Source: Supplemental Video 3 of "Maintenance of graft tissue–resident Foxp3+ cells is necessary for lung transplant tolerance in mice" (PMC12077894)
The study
The authors use mouse lung transplants and retransplants to study Foxp3+ (regulatory T) cells inside tolerant lung grafts, and how they relate to other immune cells there.

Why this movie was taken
It is part of the work on B cells. A BALB/c lung was transplanted into a B6 CD11c-EYFP mouse given costimulatory blockade, then at least 30 days later retransplanted into a non-immunosuppressed B6 Foxp3-GFP mouse. CMTMR-labelled B6 B cells were injected two days after retransplantation, and the graft was imaged in the living mouse by two-photon microscopy the next day. CD11c+ cells, which mark bronchus-associated lymphoid tissue, are described as yellow (large cells look pale cream here); recipient Foxp3+ cells are green; B cells are red. Blue is not explained for this movie; elsewhere in the paper it is collagen signal. Single panel; circles were added by the authors. Scale bar 20 µm. The clock reads 0:21:33 in both the first and last frames supplied, so the time span is unsure.

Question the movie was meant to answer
How do recipient Foxp3+ cells and B cells behave relative to each other in areas with CD11c+ cells?

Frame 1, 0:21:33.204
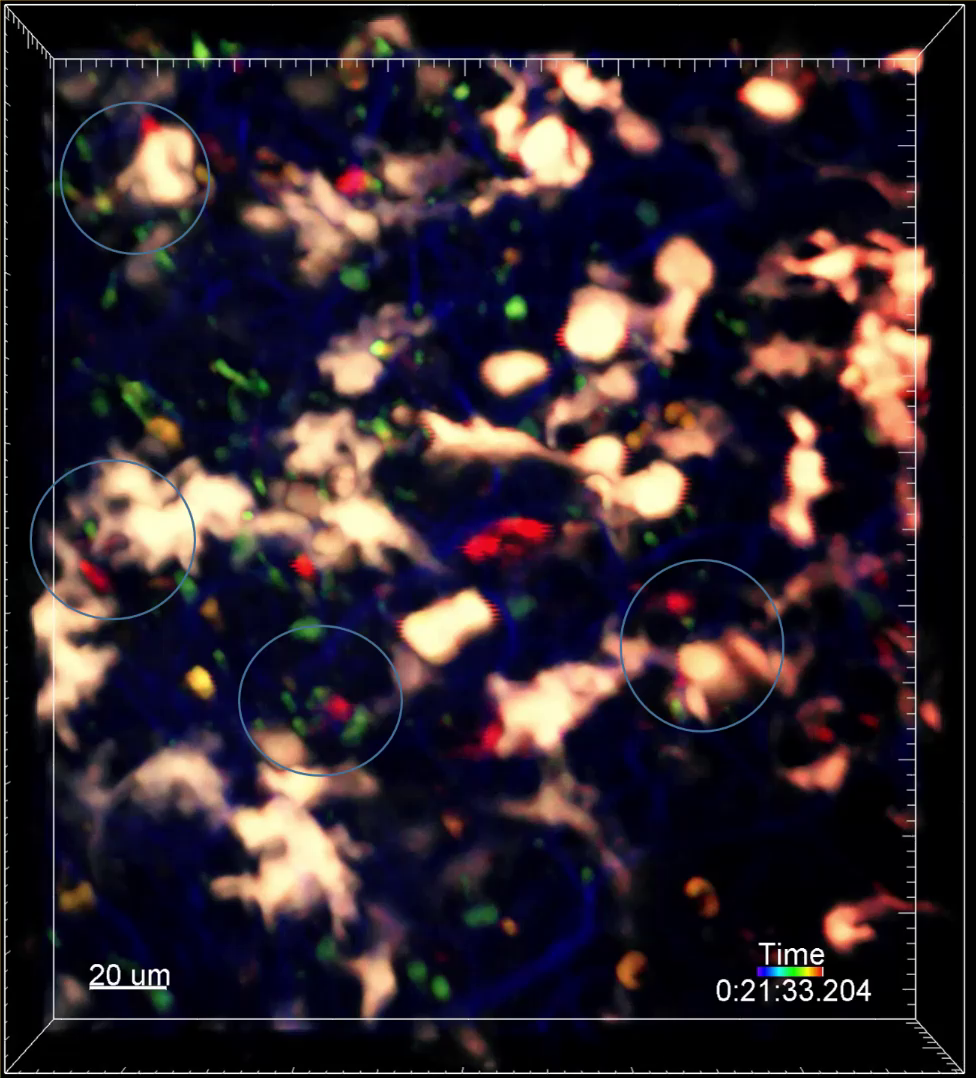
The graft is a tolerant BALB/c lung carrying immune tissue built up in its first host. Its EYFP-labelled CD11c+ cells came from that B6 host, marking areas of bronchus-associated lymphoid tissue, whereas the Foxp3-GFP cells belong to the second, non-immunosuppressed recipient and must have entered within about three days. The CMTMR-labelled B cells have had roughly a day to arrive from blood. In tolerant mouse lung grafts, such tissue holds T cells, B cells and CD11c+ clusters, with Foxp3+ cells often close to CD11c+ cells (PMC11835794). The movie asks whether Foxp3+ cells and B cells meet in these areas.

The clock reads 21:33, so this opening view probably shows a late state rather than the start. Both populations lie inside the CD11c+ cell network. The CD11c+ cells form branched, clustered bodies typical of dendritic cells, plus rounder ones that could be macrophages, since alveolar macrophages also express CD11c (PMC2527294). Foxp3+ cells are numerous and scattered, some elongated as if crawling; B cells are sparser. In the circled areas, B cells sit near CD11c+ cells, and one, in the lower of the two left-hand central areas, lies among several Foxp3+ cells. That closeness permits interaction, but a single projected view cannot establish contact or its duration. The faint fibrous background is probably collagen.

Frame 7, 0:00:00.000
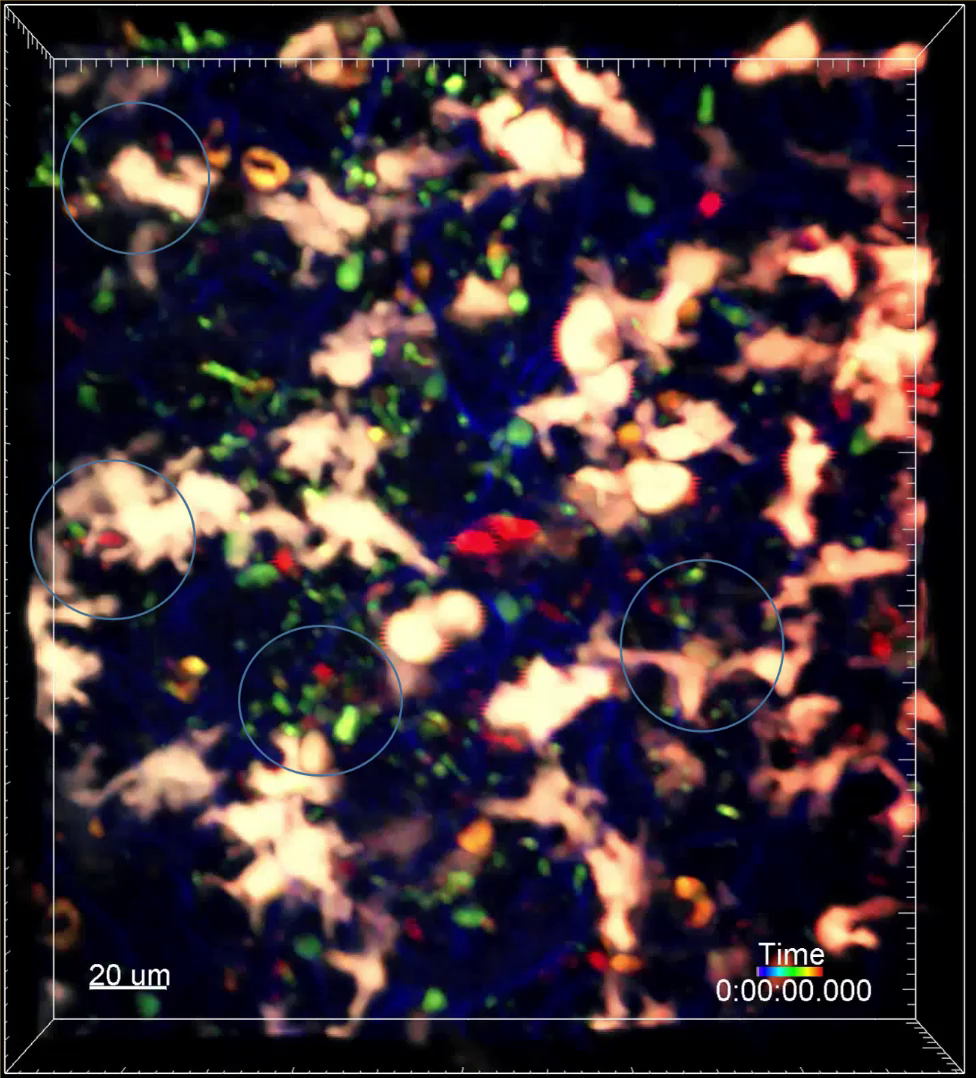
The clock now reads zero, and Foxp3+ cells and B cells already share the CD11c+ areas at the start of a roughly 21-minute recording. In the lower left-central circle, a B cell lies among several Foxp3+ cells both here and in the 21:33 view; if it is the same cell, its two positions are only about 10 µm apart. That fits lymphocytes lingering in a shared niche, perhaps held by chemokines or repeated brief contacts, but two time points cannot show continuous contact. In the middle-left circle, a CMTMR-positive body is lodged in a hollow of a branched CD11c+ cell, with a Foxp3+ cell about 9 µm away across a CD11c+ process, so all three cell types are packed into one spot.

Much of the branched CD11c+ network keeps its place, like resident dendritic cells, while other CD11c+ cells differ in shape or position: the right-hand circle holds slender processes here but plumper bodies at the end. The paired central B cells barely shift. Foxp3+ cells look more abundant here than later; migration out of the volume, bleaching or focal drift could each explain that.

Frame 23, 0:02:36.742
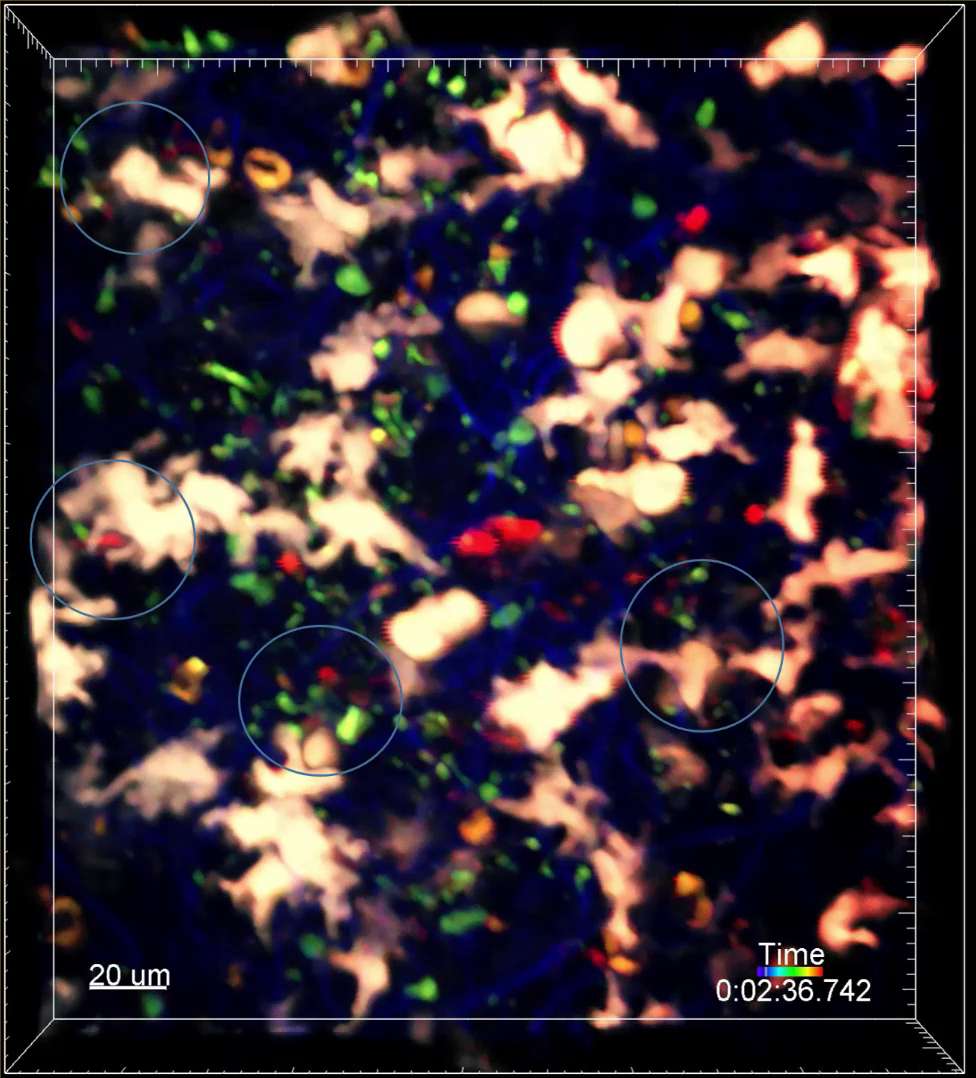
B cells in the same tissue are now behaving in two ways: some crawl through the CD11c+ network while others stay put. One emerges beside a rounded CD11c+ cell right of the central B-cell pair and, once clear of it, travels about 17 µm in roughly 100 seconds. Its average of about 10 µm/min includes one fast step near 20 µm/min, then slower ones as it nears an elongated CD11c+ cell, ending a few micrometres away. That lies within the spread for B cells in lymph-node follicles, about 8 ± 5 µm/min (PMC9627044), so this is probably active, actin-driven crawling and the slowing may be a brief pause to sample that cell, though contact is unproven. A second B cell, higher up, creeps about 6 µm toward the CD11c+ cluster in the first minute, then stalls and becomes irregular, as if probing.

In the lower left-central circle, the B cell and its Foxp3+ neighbours hardly move; a small Foxp3+ body lies about 6 µm off, while the largest is about 15 µm away. Because other B cells move freely nearby, local cues probably hold this one. CD11c+ bodies stay anchored while some change outline.

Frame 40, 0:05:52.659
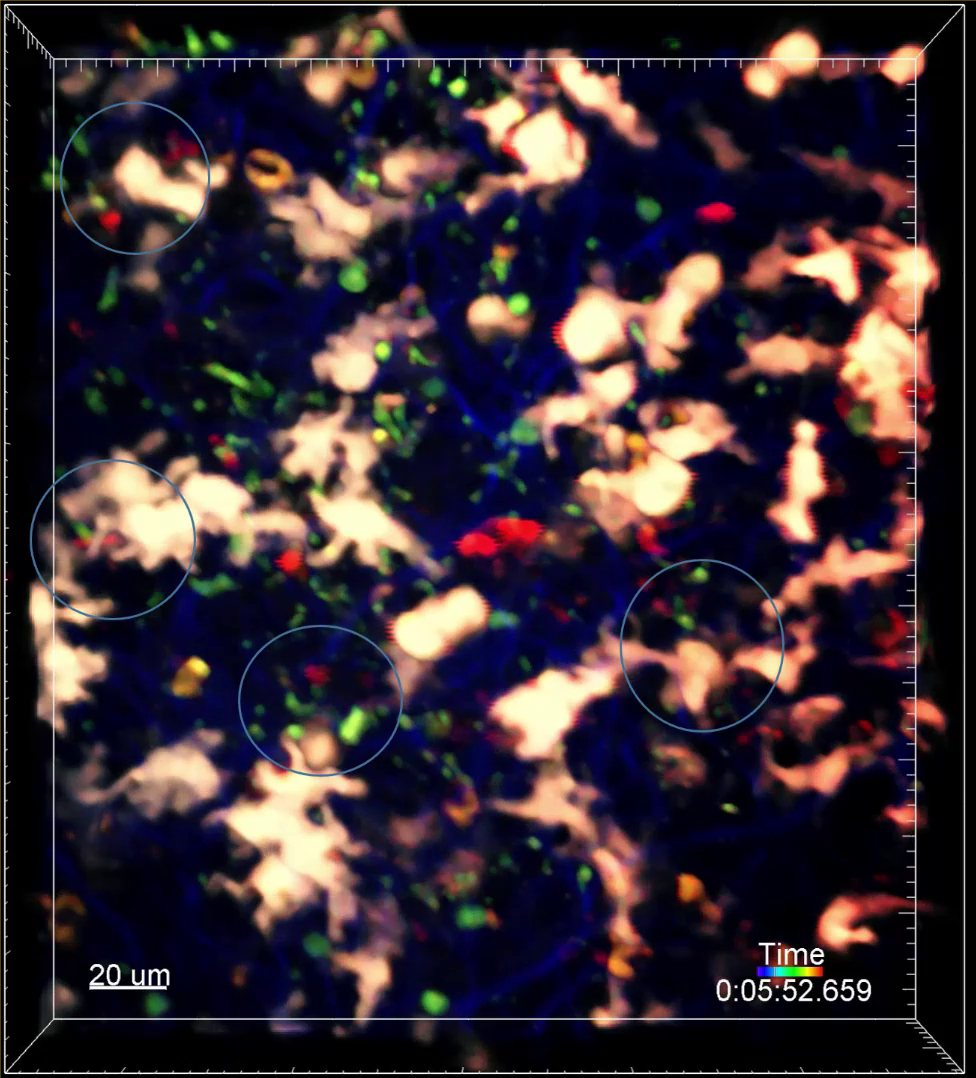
B cells are exploring the CD11c+ network by moving, pausing and turning, while most Foxp3+ cells keep their places. The B cell that had neared the elongated CD11c+ cell overlaps its far side from about 3:15 to 4:34, consistent with a brief contact or passage at another depth. At 5:13 a B cell is back on the near side, its tail pointing to the elongated cell; by 5:33 it is beside the rounded CD11c+ cell where the first began, and by 5:52 just below it. This fits one cell rushing back, but over 30 µm/min far exceeds usual B-cell crawling, so carriage by flow or a second cell remains possible.

The upper B cell stretches and reverses direction, coming within about 11 µm of a Foxp3+ cell before withdrawing. That Foxp3+ cell stays in place but draws out a point toward the B cell, perhaps probing. At the left CD11c+ cluster, another B cell appears by 4:34 and overlaps a small Foxp3+ body from about 5:13. In the upper-left circle, a B cell becomes clear by 3:35, probably from another depth, and remains about 5 µm from a Foxp3+ cell beside CD11c+ tissue. Local adhesion or chemokines may hold these cells, but regulatory signalling is not shown.

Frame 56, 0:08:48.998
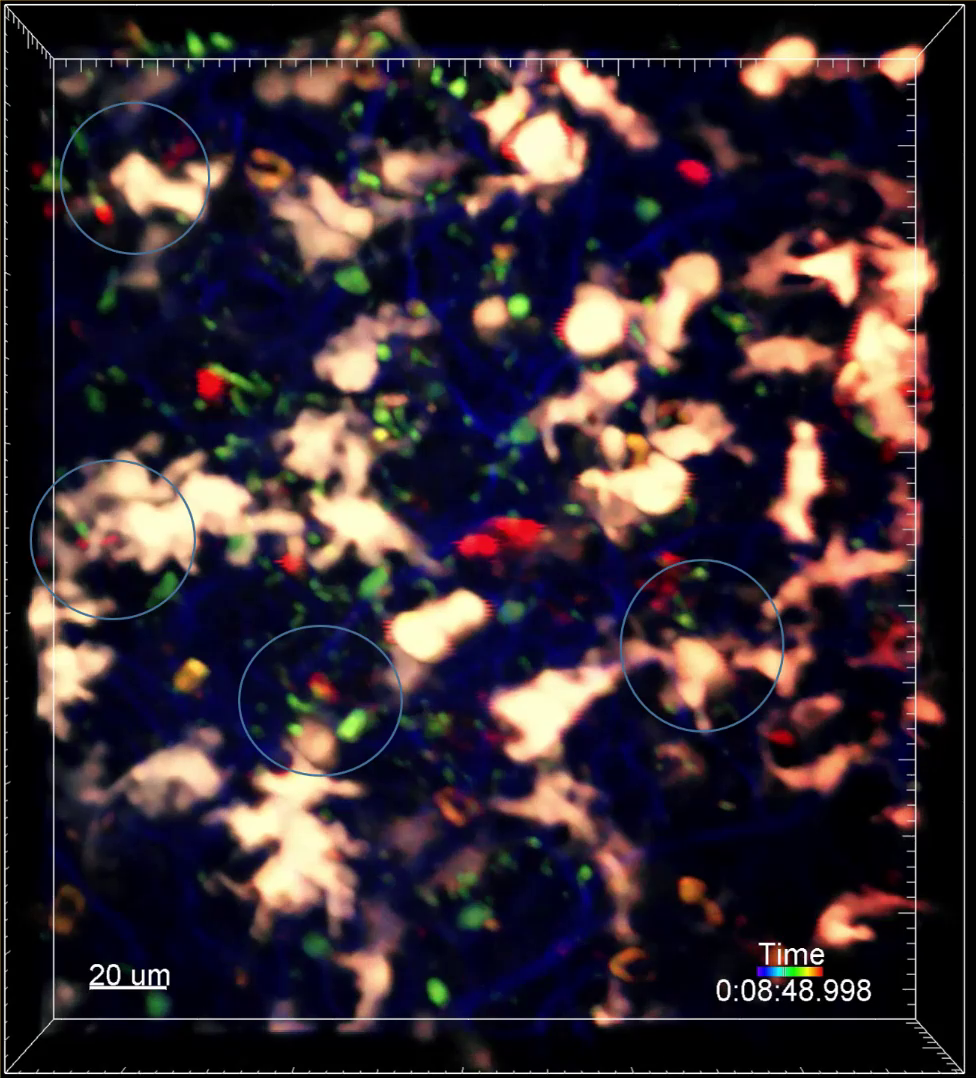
B cells keep switching between probing and crawling, and several are now drawing closer to Foxp3+ cells. The B cell that came to rest below the rounded CD11c+ cell holds still for about two minutes, then creeps some 5 µm to the edge of the right-hand circle by 8:48, about 9 µm from a Foxp3+ cell. The upper B cell wavers until about 7:30, then stretches, bends into a crescent and travels about 10 µm, as expected of crawling through confined tissue; it stays about 15 µm from its settled Foxp3+ neighbour, so close approach is not inevitable.

Above the left CD11c+ cluster, a B cell becomes visible by 7:11 and crawls at about 7 µm/min until it overlaps the end of an elongated Foxp3+ cell at 8:48. In the lower circle, the B cell leaves its resting place after 7:11, moves about 3 µm and overlaps a small, stationary Foxp3+ body from about 7:50. In the upper-left circle, the B cell nearly abuts its Foxp3+ neighbour. Foxp3+ cells move too: one crawls about 12 µm at 4 µm/min toward the middle-left circle. Shared chemokine cues could gather these cells, but random searching could also produce the encounters.

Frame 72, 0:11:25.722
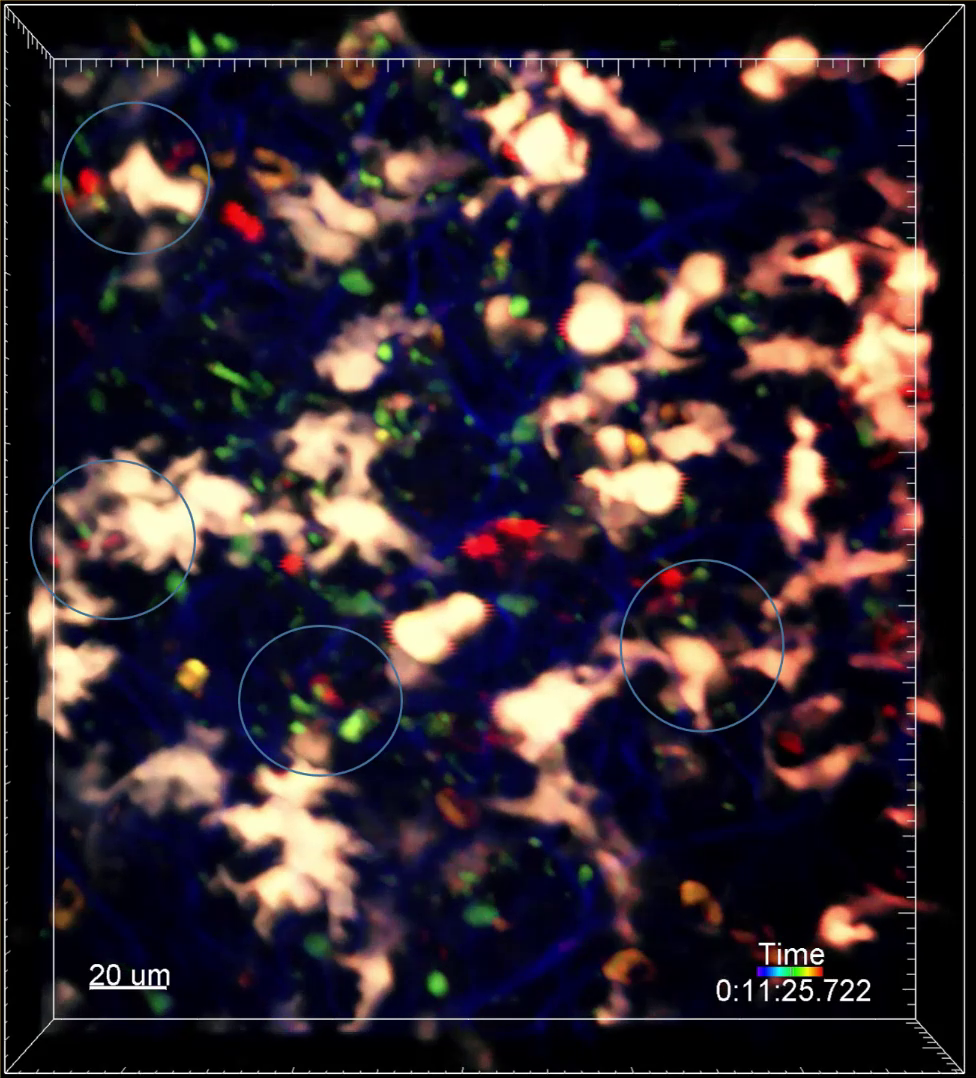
Foxp3+ cells and B cells are now meeting on two time scales, fleeting and sustained. A B cell appears between two CD11c+ bodies just outside the upper-left circle by 9:08 and then stays put. A Foxp3+ cell overlaps its flank at 10:07, lies at its edge at 10:26, draws slightly clear at 10:46 and is gone by 11:06, so the encounter lasts under about 80 seconds. That fits a motile regulatory T cell briefly scanning a B cell, as follicular regulatory T cells probe B cells in lymph-node germinal centres (PMC6146081), although passage at another depth would look similar.

Inside that circle, the B cell shifts about 9 µm around its Foxp3+ neighbour yet remains beside it, suggesting a mobile association, perhaps held by adhesion. In the lower circle, the B cell stays overlapped with the small Foxp3+ body throughout, a longer meeting if they share a depth.

The B cell that overlapped the elongated Foxp3+ cell vanishes by 9:08. It is probably not the newcomer: more than 40 µm in 20 seconds far exceeds crawling speed, so it more likely changed depth. Two rounded Foxp3+ cells flash into the same spot only at 9:47, perhaps passing through. The upper B cell also leaves view, while the central pair and most CD11c+ cells stay anchored.

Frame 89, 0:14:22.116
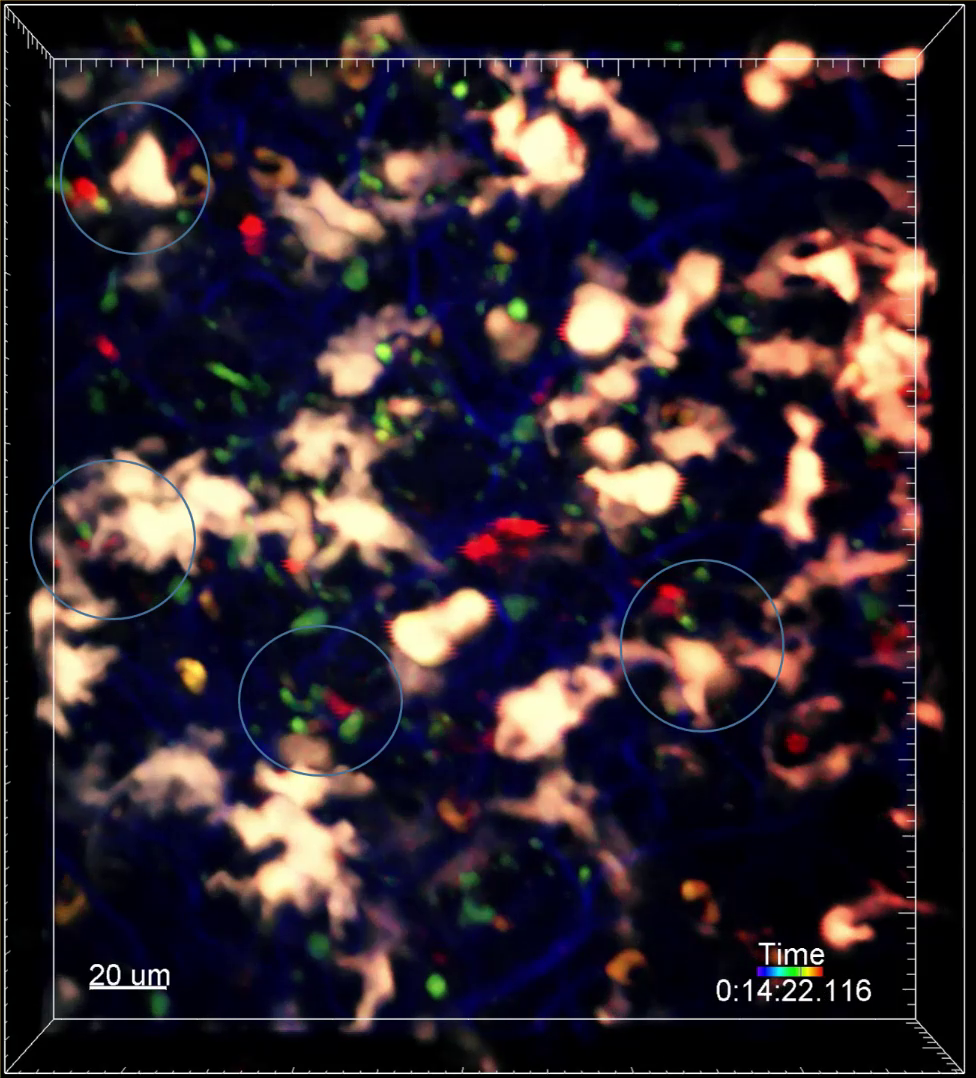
The B cell in the lower left-central circle is now changing Foxp3+ partners, so shared niches hold cells that keep repositioning rather than sitting fixed. After more than four minutes overlapping a small stationary Foxp3+ body, it stretches from about 12:24 and slides some 5 µm off it toward the larger Foxp3+ cell, ending almost against that one. In the right-hand circle, the B cell shifts about 5 µm, merging in projection with a fainter CMTMR-positive body, until it borders a small Foxp3+ cell. These slow moves, well below free crawling speed, suggest short-range probing, perhaps guided by chemokines or adhesion; overlap in depth remains possible.

Foxp3+ cells also approach: one crawls about 13 µm at roughly 4–5 µm/min to the edge of the lower circle, so both populations may contribute to clustering. In the upper-left circle, the B cell stays beside its Foxp3+ neighbour while the adjacent CD11c+ cell draws in a lobe, showing that this anchored cell still remodels. The B cell just outside that circle, which the Foxp3+ cell had briefly met, stays within a few micrometres of its place. Another B cell brightens by 13:42 farther down, probably rising from another depth.

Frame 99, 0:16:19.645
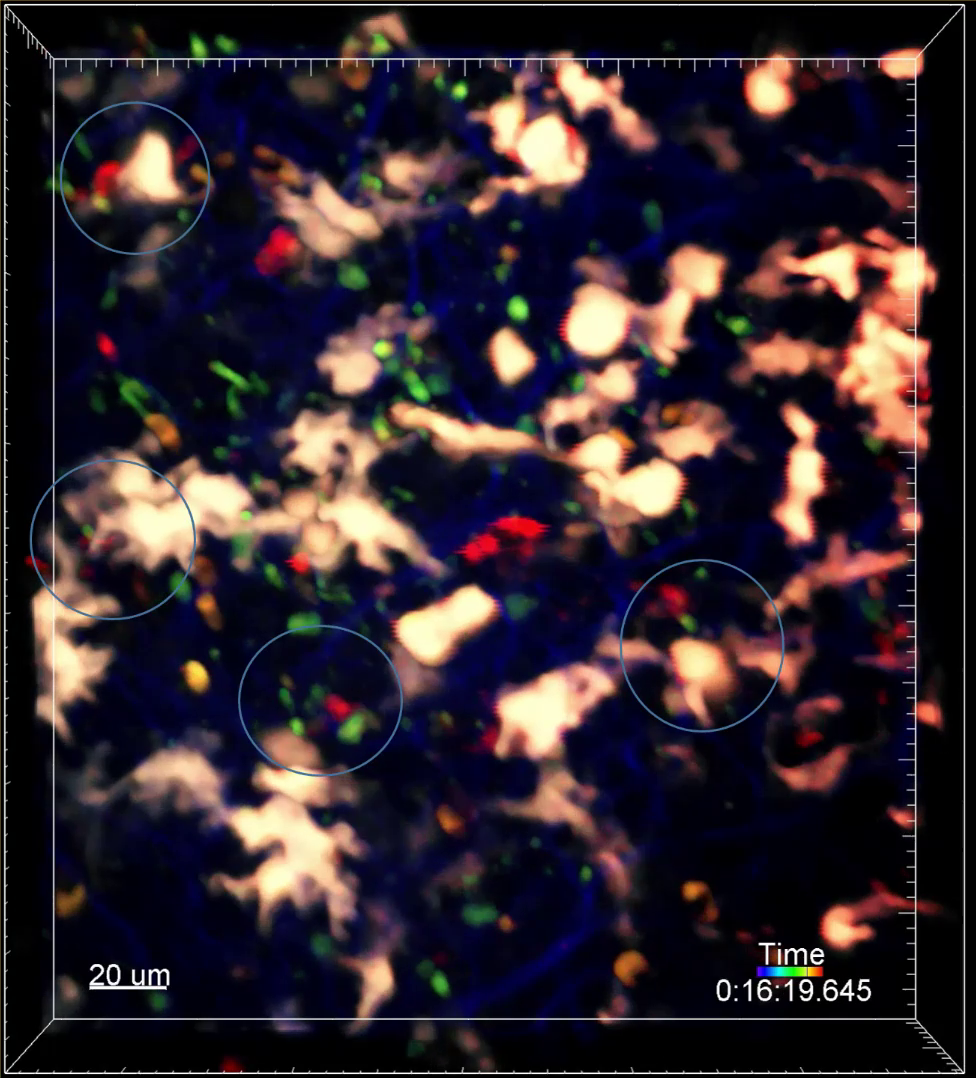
The B cell in the upper-left circle is now linking two partners: it shifts about 7 µm from the outer side of its Foxp3+ neighbour to lie between that cell and the CD11c+ cell, bordering both in projection. Such a three-cell cluster could let a regulatory T cell influence antigen-driven B-cell responses near a dendritic cell, but no signalling is shown. The B cell just outside this circle, the one briefly met by a Foxp3+ cell at about 10:07, ends its long pause: it elongates and crawls to a larger CD11c+ body. It ends only about 9 µm away, but its bent path of some 13 µm in under two minutes gives a speed like that of the earlier free crawler, so it kept its motility while waiting. In the lower left-central and right-hand circles, B cells stay beside their Foxp3+ neighbours, so those approaches have become sustained associations.

A long CD11c+ cell or process appears by 15:01, some 35 µm within 20 seconds, too fast for dendrite growth. A Foxp3+ body beside a mixed-signal body appears near the middle-left circle at the same time, so the tissue probably shifted in depth. A Foxp3+ cell overlapping the central B-cell pair at 15:20 but absent by 15:40 therefore cannot be called contact.

